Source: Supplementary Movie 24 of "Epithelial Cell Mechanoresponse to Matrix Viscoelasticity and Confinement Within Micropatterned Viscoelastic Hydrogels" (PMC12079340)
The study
The authors make polyacrylamide hydrogels whose stiffness and stress relaxation can be set separately, and test how these properties, and confinement to narrow adhesive lines, affect single human breast epithelial cells (MCF-10A).

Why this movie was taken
It is one of four movies of cells confined to 5 µm wide fibronectin lines, one per gel type (soft or stiff, elastic or viscoelastic). This one is the soft viscoelastic gel (Young's modulus about 0.3 kPa). The lines themselves are not labelled. Grey is transmitted light (DIC); blue is DNA (the live dye is not named). Cells were plated at least 24 h earlier and treated with mitomycin C for 1 h before filming to block division. Single panel; the field appears tilted, with black corners outside the image. Images every 3 min for 15 h; clock in hh:mm at top left. Scale bar 100 µm.

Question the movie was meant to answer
How do cells confined to narrow lines on a soft viscoelastic gel behave over 15 h: what shape do they take, and do they move, how far and in which directions?

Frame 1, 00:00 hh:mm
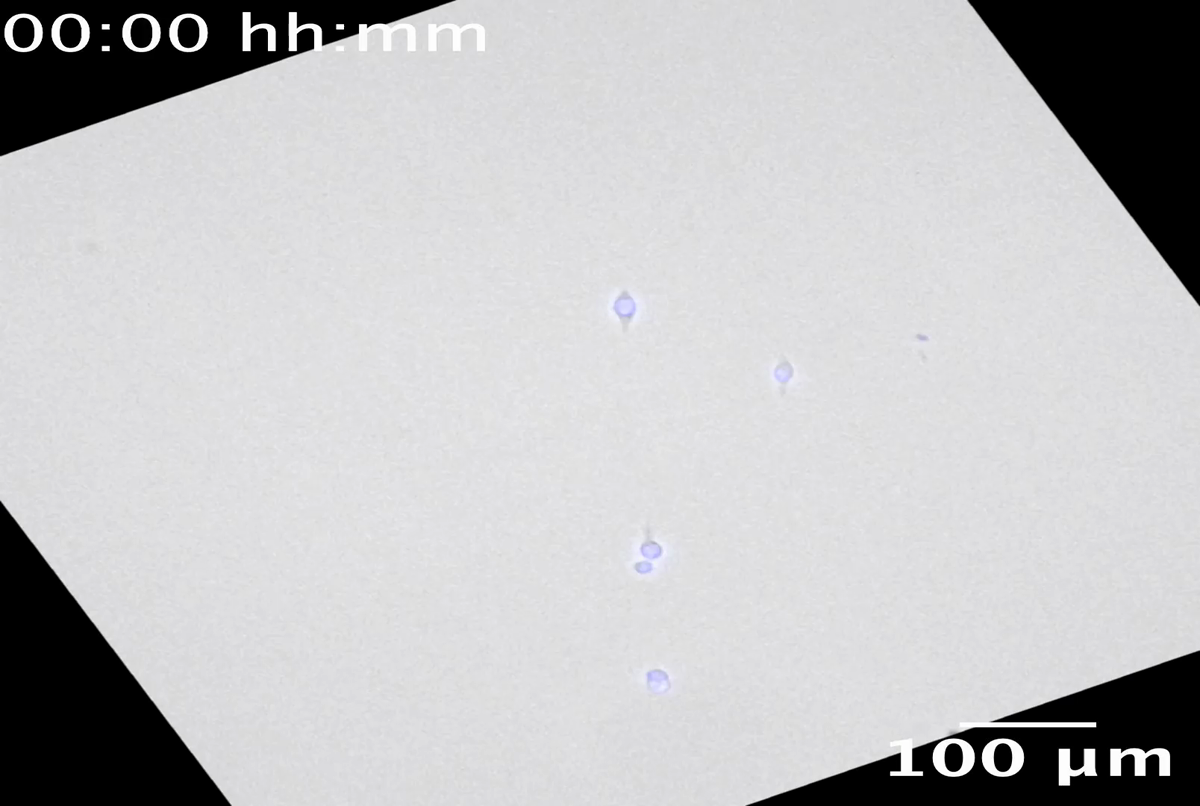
These are single MCF-10A breast epithelial cells, held to 5 µm fibronectin lines on a very soft gel that relaxes under load. Normally integrins bind fibronectin, actin polymerisation pushes protrusions forward, and myosin pulls against the adhesions; resistance from the substrate strengthens those adhesions and lets the cell spread. A line narrower than the cell restricts this to one axis, so a cell must elongate along it and break symmetry between its two ends to travel. At about 0.3 kPa, with stress dissipating, the gel may offer too little resistance for stable adhesions, or its yielding may help cells move; the movie tests shape and motility under these conditions. Mitomycin C should keep division from confusing the tracks.

At the start, at least a day after plating, the cell bodies are only about 15 µm wide and almost filled by the DNA signal, which suggests weak spreading. Yet all lie along one axis, probably the hidden line direction. Because the picture is displayed about 1.5 times too wide, lengths along that axis are larger than they look. The tapered cell spans about 45 µm, the cell beside it about 40 µm, and another puts out a thin process of about 20 µm. That cell touches a smaller, round DNA-positive body, perhaps a neighbour or a dying cell. A fourth, blunt cell is an oval of about 16 by 25 µm with no clear process. A tiny DNA-positive speck is probably a fragment. Movement cannot yet be judged.

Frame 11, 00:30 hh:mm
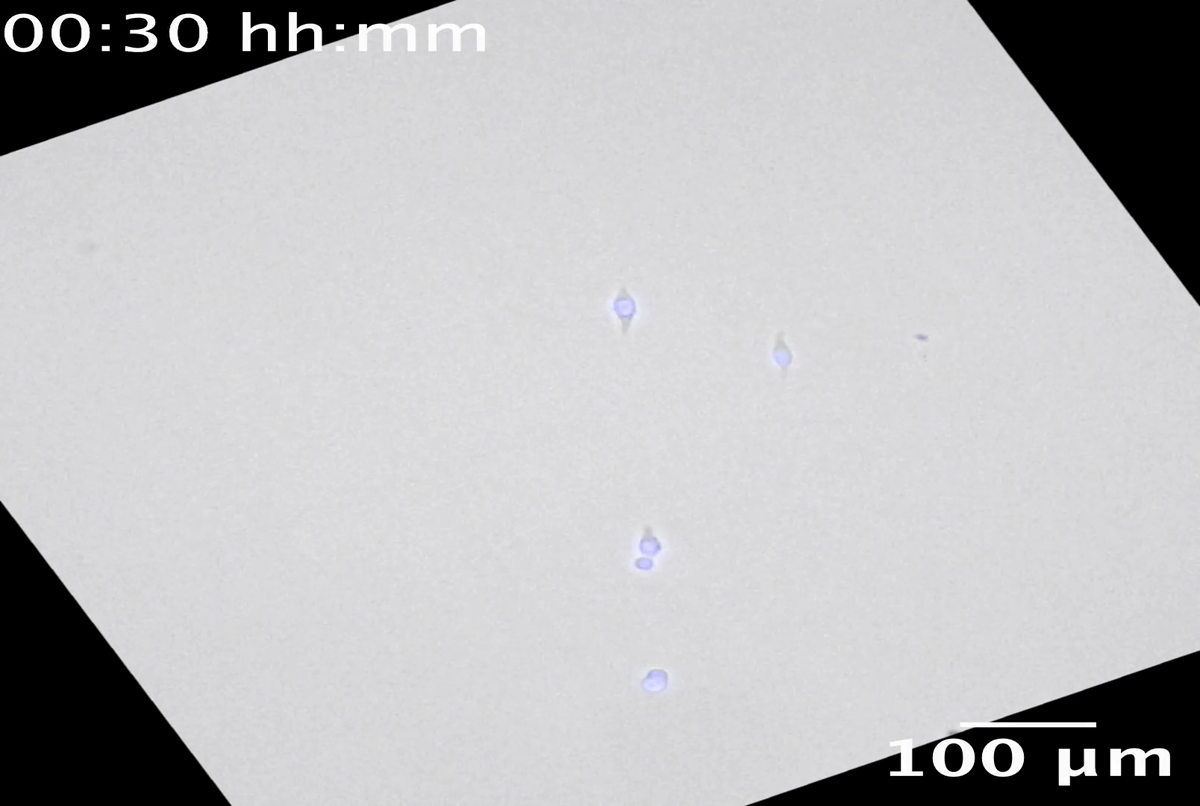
One cell has turned its two-ended shape into directed migration. The cell beside the tapered one first reached out at both ends, to about 55 µm by 00:09, while its nucleus held its place for about 12 minutes. The nucleus then advanced roughly 18 µm along the line by 00:30, mostly between 00:12 and 00:21, as the trailing end came in and the cell shortened to about 35 µm. It now has a broader process reaching about 20 µm ahead of the nucleus and only a thin tail behind, so the ends have become front and rear. Probably actin-driven protrusion gripped the fibronectin ahead while myosin contraction drew the body forward and released the rear; neither is labelled. Even this soft, relaxing gel can therefore support traction, and a weakly spread cell need not be immobile.

Not every cell does this. The tapered cell keeps processes at both ends and stays put, perhaps because their pulls balance. The touching cell's single process has thickened, but that cell and its small DNA-positive companion shift together by only about 4 µm. The blunt cell, lacking a clear process, makes no clear advance.

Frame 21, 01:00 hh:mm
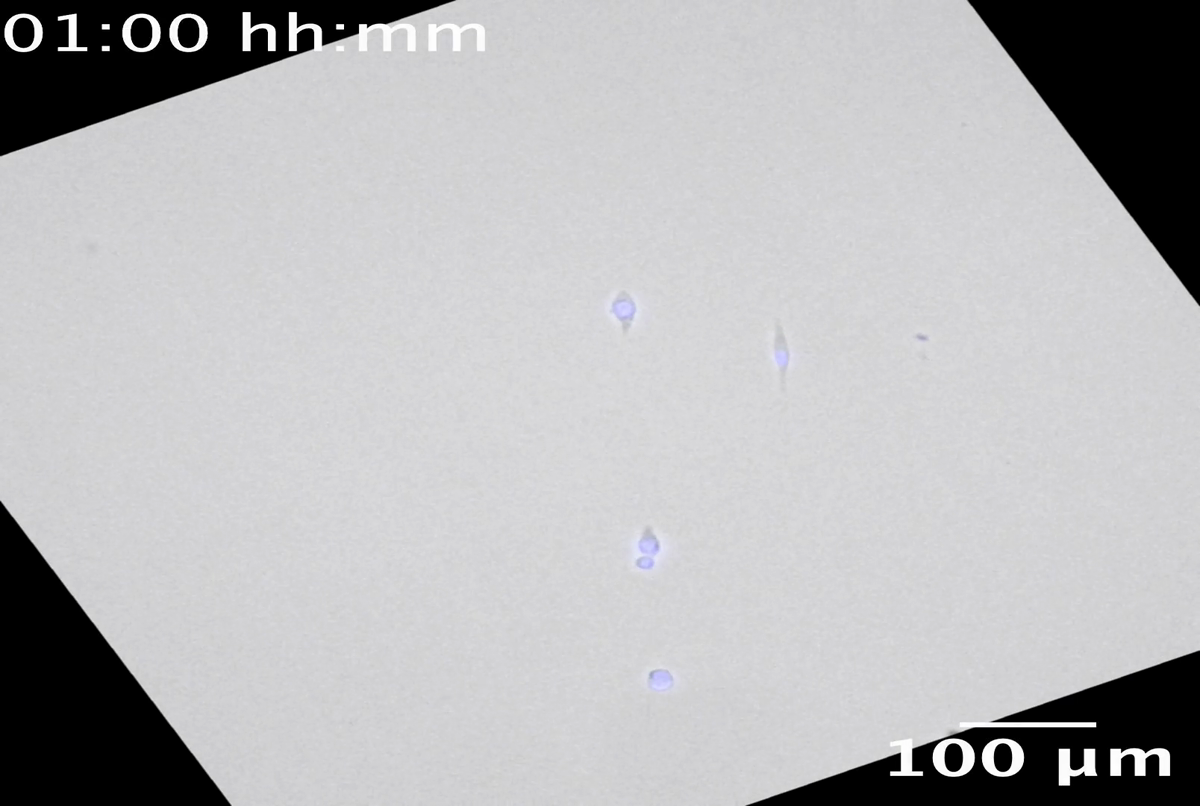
The migrating cell has stopped travelling and is spreading along its line instead. Its nucleus stays within a couple of micrometres of its 00:30 position, while the cell lengthens from about 50 µm to 70 µm or more, a thin spindle already clearly longer by 00:45. The front process reaches further ahead, and the rear tail lengthens too, so its earlier run now looks like a single step rather than sustained migration. Probably both ends now grip the fibronectin and pull against each other, holding the nucleus between them. The nucleus has also narrowed, as expected if the elongating cell squeezes it from the sides. So this soft, relaxing gel can hold adhesions firm enough for strong elongation, at least in one cell.

The tapered cell stays put, its forward process shorter and blunter. The touching pair hardly changes. The blunt cell drifts about 4 µm sideways, across the line axis, more like rocking on a weak attachment than crawling.

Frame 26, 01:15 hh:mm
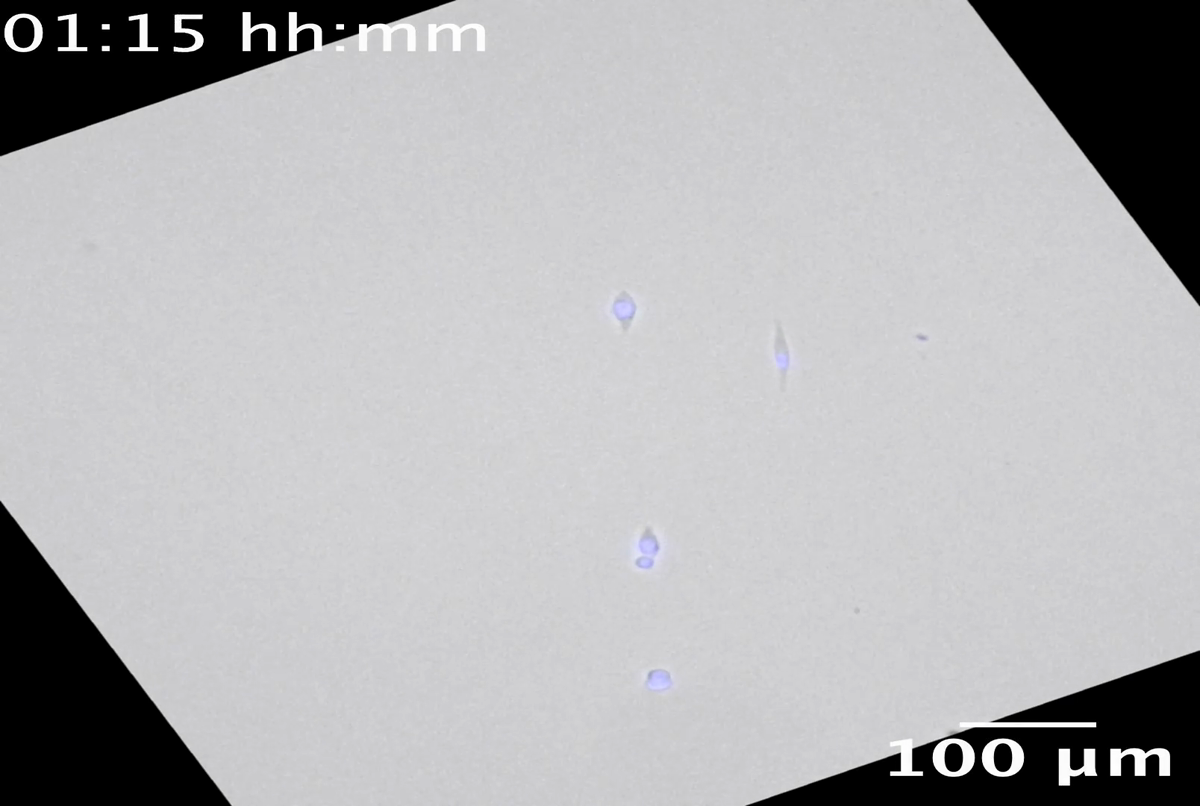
The spindle-shaped cell holds its ground but does not hold still: it is probing along its line rather than migrating. Its front process pulls back by roughly 8 µm around 01:03 to 01:06, then reaches out again by 01:12, so the cell ends about as long as it began, roughly 70 µm. The nucleus meanwhile settles only about 3 µm toward the rear, leaving a longer, broader stretch of cytoplasm ahead of it. Such a quick retreat and recovery fits a protrusion whose adhesions slip under myosin pull and are then rebuilt by new actin growth, perhaps because this gel yields under load. The tail stays extended, so the rear probably keeps its grip and the cell gains no net distance.

The tapered cell and the touching pair stay in place with little change in shape. The blunt cell shifts only a micrometre or two and still puts out no clear process, so it remains unpolarised.

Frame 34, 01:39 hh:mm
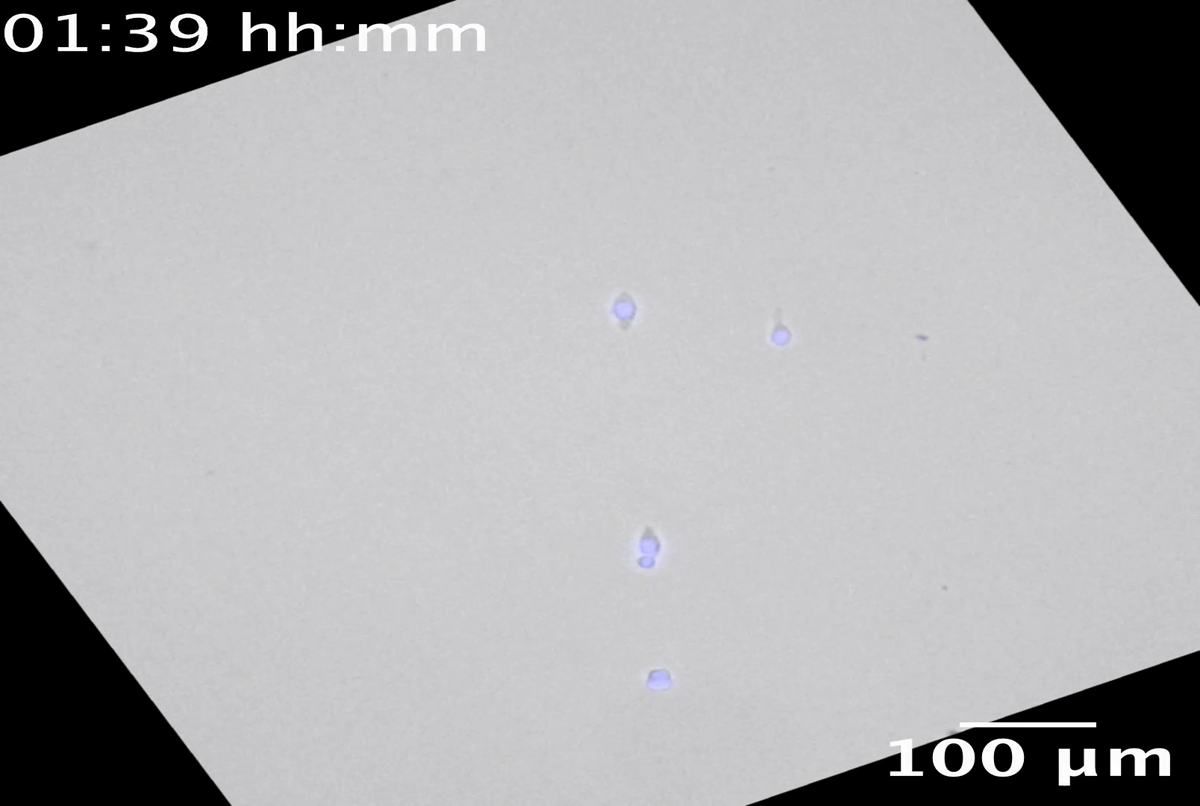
The spindle-shaped cell has completed a second step forward by letting go at the rear. Its tail, still extended at 01:21, snaps in by about 15 µm by 01:24, while the nucleus moves only about 2 µm. The nucleus then advances about 22 µm toward the front process between 01:27 and 01:39, and the cell collapses from about 70 to 40 µm long. This order suggests that rear adhesions failed under myosin tension and the still-anchored front then reeled in the body; neither myosin nor adhesions are labelled. Other cells on narrow lanes also show ends that repeatedly extend and retract (PMC11062138). The nucleus becomes wider, as expected once the stretched cell stops squeezing it.

The front tip gains only about 13 µm, late in the step, so roughly half of this move is recoil of the body rather than new protrusion. The earlier "single step" reading needs revising: this cell moves in repeated stretch-and-release steps, both in the same direction so far.

The tapered cell, the touching pair and the blunt cell stay in place, so motility remains confined to one cell.

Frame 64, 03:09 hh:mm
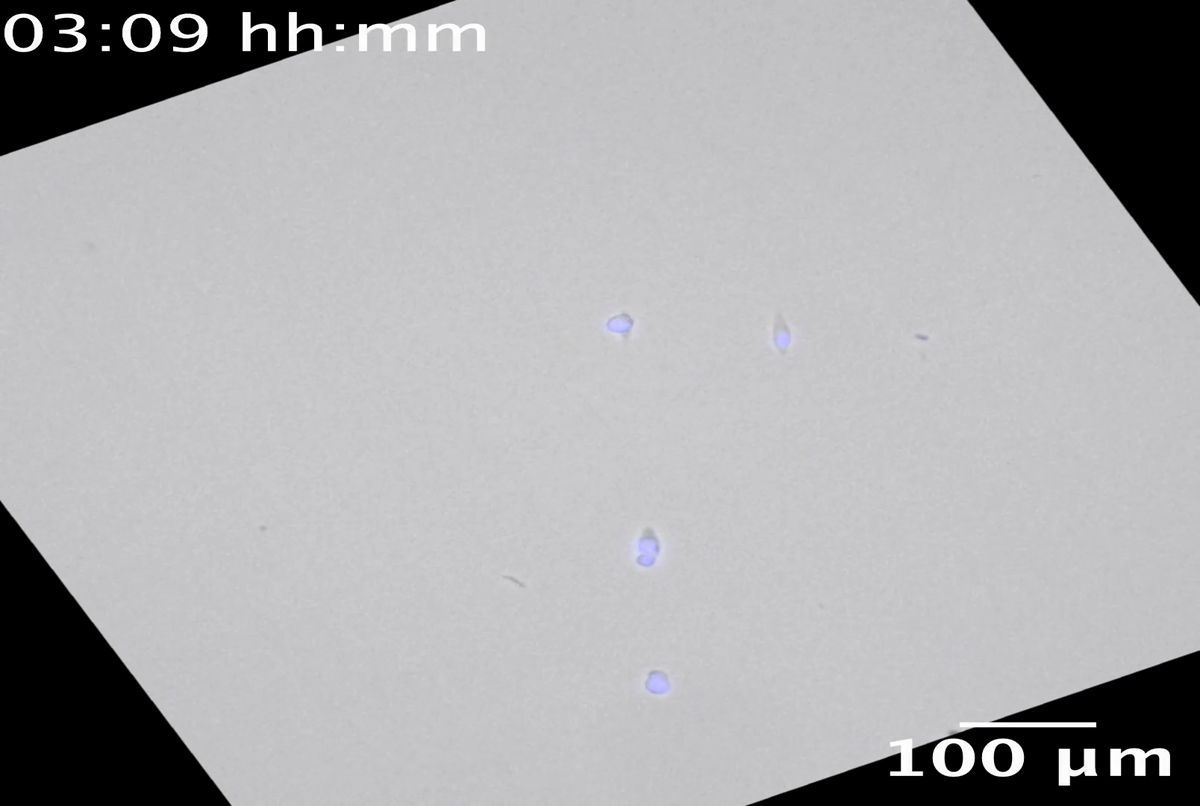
The motile cell now reverses along its line, so its earlier one-way stepping has not become persistent migration. It withdraws the thin process left at 01:39 while putting out a short tail on the other side by 01:45, and its nucleus moves about 19 µm toward that tail by 02:06. By 02:24 it is stretched again to nearly 50 µm, with a new, broader process on the side it had left. The nucleus then follows that process back about 17 µm by 02:54, leaving almost no net gain. Probably the two ends compete for grip, and whichever holds draws the body toward it. The broader stretch of cytoplasm stays on the same side of the nucleus through both moves.

The tapered cell also moves, so motility is no longer confined to one cell. Its nucleus travels about 18 µm along its line while the process behind it comes in by about 20 µm and the opposite process stays out, gaining several micrometres. Its nucleus shortens from an oval to nearly round. Loss of grip at the trailing end would explain both, so the body may be drawn toward the end that still holds.

The touching pair and the blunt cell remain essentially in place, still compact.

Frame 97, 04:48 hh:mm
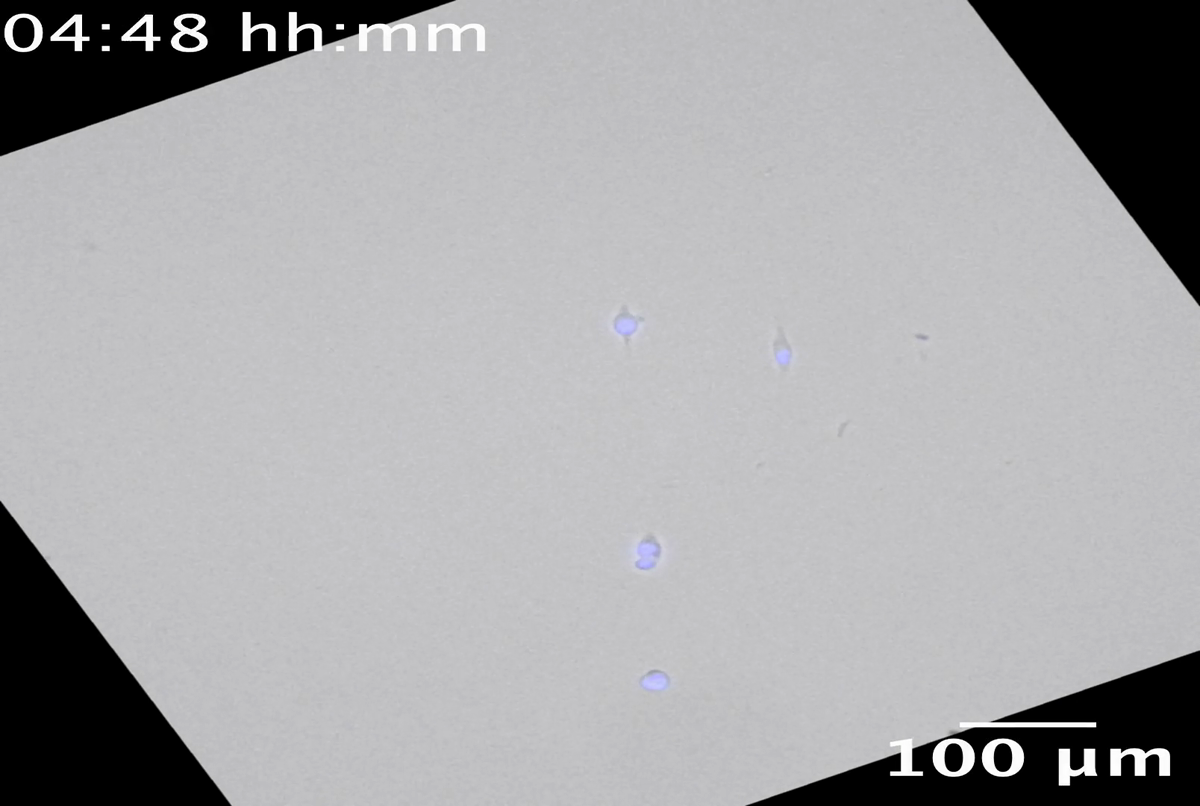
The motile cell changes direction again, still going back and forth rather than migrating persistently. Its nucleus stays within a few micrometres of one place until about 03:42 while a thin process opposite the broad one lengthens, and the cell reaches roughly 50 to 55 µm between 04:00 and 04:33. The nucleus then creeps about 20 µm toward the thin process by 04:48, and the broad end withdraws behind it. Unlike the abrupt release at 01:39, this looks gradual, so old adhesions probably slip or turn over steadily as the new side gains grip.

The formerly tapered cell restores its two-ended shape. Its body, bulging to one side of the line, shifts about 5 µm back onto the axis between 04:00 and 04:15, as fine processes appear at both ends; it lengthens from about 23 to 40 µm and its nucleus becomes oval along the line again. Probably renewed pull along the line recentred it, so its earlier sliding was not permanent detachment. A small dark nub at its side may be a bleb, failed off-line probing or an attached particle.

The blunt cell rounds up, shortening along the line to nearly equal length and width. The touching pair draws its process in by about 6 µm.

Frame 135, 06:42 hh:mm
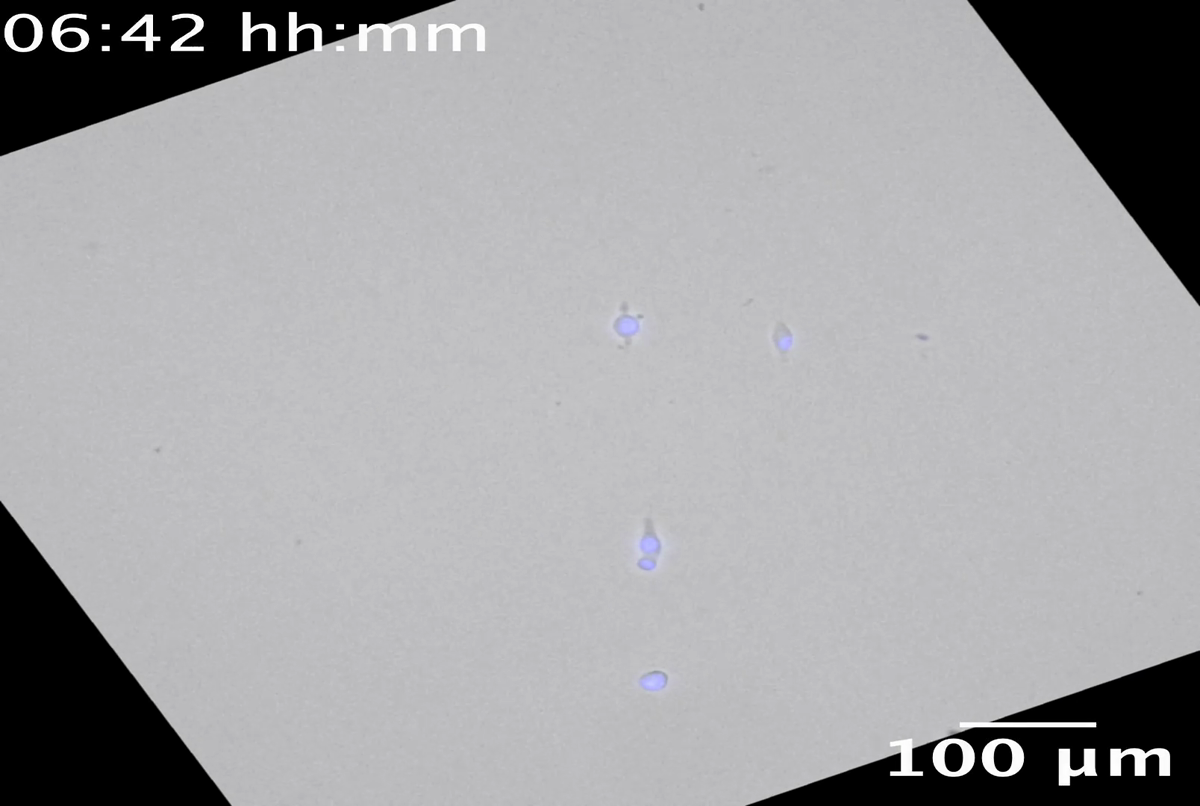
The touching pair finally breaks symmetry: its larger cell extends a long process along the line, away from the smaller body. The process is clear by 05:45 and its tip gains about 17 µm by 06:42, while the nucleus follows by about 8 µm. The companion stays behind, widening the distance between the two DNA signals from about 15 to 24 µm, so the two are at least partly separable bodies. Contact may bias protrusion to the free side, though one pair cannot show this.

The motile cell reverses yet again, its nucleus running about 19 µm back toward the broad end between 04:48 and 05:06 as the thin end lets go. It then shifts back and forth by several micrometres, and its process becomes shorter and broader, suggesting the body caught up with an anchored end that then stalled.

The formerly tapered cell stays put. Its side nub has lasted over two hours as a compact dark dot, too long for a single typical bleb, and a loose strand drifts onto its lower process around 06:27. The nub, and any beading of that process, may therefore be captured debris rather than part of the cell. The blunt cell becomes almost spherical by 06:12 and remains unpolarised.

